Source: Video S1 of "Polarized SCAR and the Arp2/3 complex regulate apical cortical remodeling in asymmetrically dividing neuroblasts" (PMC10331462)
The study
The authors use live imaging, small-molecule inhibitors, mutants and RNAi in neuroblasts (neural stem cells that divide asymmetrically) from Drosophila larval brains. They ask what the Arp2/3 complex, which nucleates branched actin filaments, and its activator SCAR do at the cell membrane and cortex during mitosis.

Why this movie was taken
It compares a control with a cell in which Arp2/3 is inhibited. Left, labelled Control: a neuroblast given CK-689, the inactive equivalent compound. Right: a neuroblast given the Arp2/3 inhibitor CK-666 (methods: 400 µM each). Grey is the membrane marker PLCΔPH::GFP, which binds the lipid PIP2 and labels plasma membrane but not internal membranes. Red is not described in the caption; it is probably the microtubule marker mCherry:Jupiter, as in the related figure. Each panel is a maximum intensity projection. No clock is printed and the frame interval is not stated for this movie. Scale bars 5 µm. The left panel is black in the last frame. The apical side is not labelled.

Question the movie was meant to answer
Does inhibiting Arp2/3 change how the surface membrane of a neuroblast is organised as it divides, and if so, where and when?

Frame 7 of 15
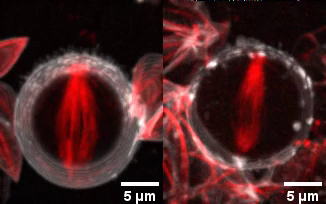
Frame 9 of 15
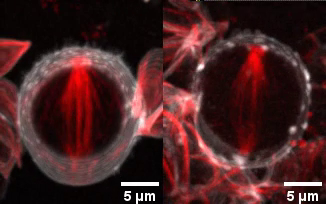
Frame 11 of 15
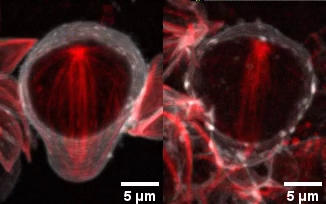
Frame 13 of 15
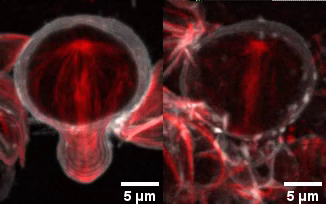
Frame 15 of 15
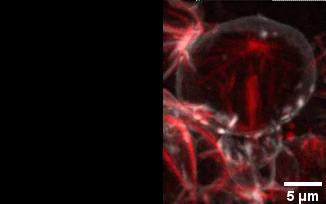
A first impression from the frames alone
The small daughter of the treated cell fills with folded membrane while the control bud is smooth. Frames: bright ribbons and folds appear within the emerging basal daughter from frame 11 and persist to the end; the control bud is a smooth finger. Inference: membrane carried basally may reach the small daughter in excess and fail to spread, which would mean Arp2/3 affects how surface area is shared between the daughters. Crumpling against neighbouring cells is a serious alternative, because the treated daughter is embedded among them and the control bud extends into open space.

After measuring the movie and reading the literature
Treated daughter's folds partly predate division
In the one drug-treated fly stem cell filmed, the bright folds over its small daughter are real, but half of that region was already uneven before the cell began to divide and total membrane signal did not rise, so the movie gives no support for the drug sending extra membrane there.

What could not be tested comes first. The claim needs to know which cell owns each ribbon and whether folds occur in isolated treated cells. This one-colour projection of 1 treated and 1 control cell, with no other movie, cannot show either.

A Drosophila neuroblast divides into a large daughter and a small basal one. In 1 of 1 CK-666 cell the small daughter is crossed by bright ribbons; in 0 of 1 control is this so. The contrast is real: fine texture is about three times stronger (0.30-0.38 against 0.11-0.13) and persists over five frames. Few pixels saturate and no frames repeat.

The timing is mixed. The left half of the treated basal rim is rough from frame 1 (0.26-0.37), and its brightest piece can be followed through all 15 frames. The right half is smooth in frames 1-3 (about 0.09), roughens from frame 4 and reaches 0.26-0.34 in the daughter. So some folds predate division and some appear during the movie. Mean basal signal does not rise (48.3 to 45.5), which argues against a net delivery of membrane.

The control is not a fair comparison. Its bud grows into empty space; the treated daughter lies among labelled cells. Where the control touches neighbours it is just as rough (0.21-0.35). In the paper's Fig 3D the embedded cell is the control, and its daughter too is wrapped in bright membrane in a single plane.

The likeliest account, at about even odds, is that much of the pattern is contact with older progeny and neighbours. LaFoya and Prehoda (PMC8174105) describe large progeny contacts with filopodia that partly engulf undrugged neuroblasts. Against it, the ribbons' red/green ratio (1.28-1.50) is nearer the treated cell's apical rim (1.33-1.49) than the neighbours (1.73-2.02). That test is weak, because neighbours' values include their microtubules, but it keeps open that the daughter's own membrane wrinkles under confinement. Loyer and Januschke (PMC6138640) describe tubules at the previous daughter's interface, but these vanish at mitotic rounding, so they are unlikely to be the ribbons.

The source paper reports CK-666 effects on membrane at the apical side and, with a myosin marker, late protrusions of the large daughter. It does not describe folds in the small daughter. Seen: folds in one embedded treated cell, half of them on a rim that was uneven before division. Untested: their owner, their cause and any role of Arp2/3 in sharing membrane. Isolated treated and control cells in single planes would settle it.

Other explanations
1. The daughter's own membrane wrinkles as it is confined among neighbours, drug or no drug: about 28%. For: embedded, short and wide daughter; right half roughens during the movie, neuroblast-like colour. Against: left half rough from frame 1. No embedded control in this movie.
2. Surplus membrane reaches the small daughter because Arp2/3 is inhibited (first reader): about 10%. For: right half roughens and colour is neuroblast-like; PIP2-rich patches move basally in anaphase (Fig S3A). Against: basal signal does not rise; left texture predates division; visible patches lie at or above the furrow; basal patch flow also occurs in the wild type (S1C).
3. Protrusions at the new daughter interface: about 5%. For: shown in an untreated cell (Fig 1D). Against: those are late and at the cleavage site.
4. Compression, saturation or splice artefact: about 2% (a check against).
Remainder: mixtures.

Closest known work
Nearest: PMC8174105 (LaFoya & Prehoda 2021; opened). Same: worniu-GAL4 and a PH marker, projections, large progeny contacts with filopodia that partly engulf the neuroblast and shift during division. Differs: no CK-666, no folds described over the newborn daughter. Left as new: only that folds lie over the daughter of 1 CK-666 cell, cause unknown.
PMC6138640 (Loyer & Januschke 2018; opened): membrane tubules at the last-born daughter interface, lost at mitotic rounding; the interface is inherited by the next daughter. The loss at rounding argues against these tubules themselves being the ribbons. No Arp2/3 inhibition.
PMC9928585 (Nat Cell Biol 2023; opened): branched actin sets daughter size in sensory organ precursors; passages read do not mention folds.
PMC10331462 (source; opened): CK-666 effects on membrane at the apical side.
PMC7156592 (Dictyostelium surface area in division): search hit only, not opened.
Searches 17-22, 29, 30: no hit described folded membrane in the small daughter after Arp2/3 inhibition.

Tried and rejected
Whole-rim roughness 0.29-0.31 in frames 1, 4, 8 suggested that all the texture predates division; splitting the rim showed this holds for the left half only, so the claim was narrowed. Colour ratio as an ownership test went against neighbour ownership; weak, because the neighbours' value includes their microtubules, and the apical value in frames 1 and 8 (1.84, 2.06) does not behave as a stable reference. Drift by phase correlation in two patches was inconsistent (one jumps 11 px) and not used. First control-rim polygons fell partly outside the cell; redone in a check, whose frames 13-14 spill outside the narrowing bud and are not used. Red over the daughter falls 56 to 32 in the treated cell (frames 11-15) and rises 65 to 97 in the control bud (frames 11-14); staging and slab differ, not interpreted.

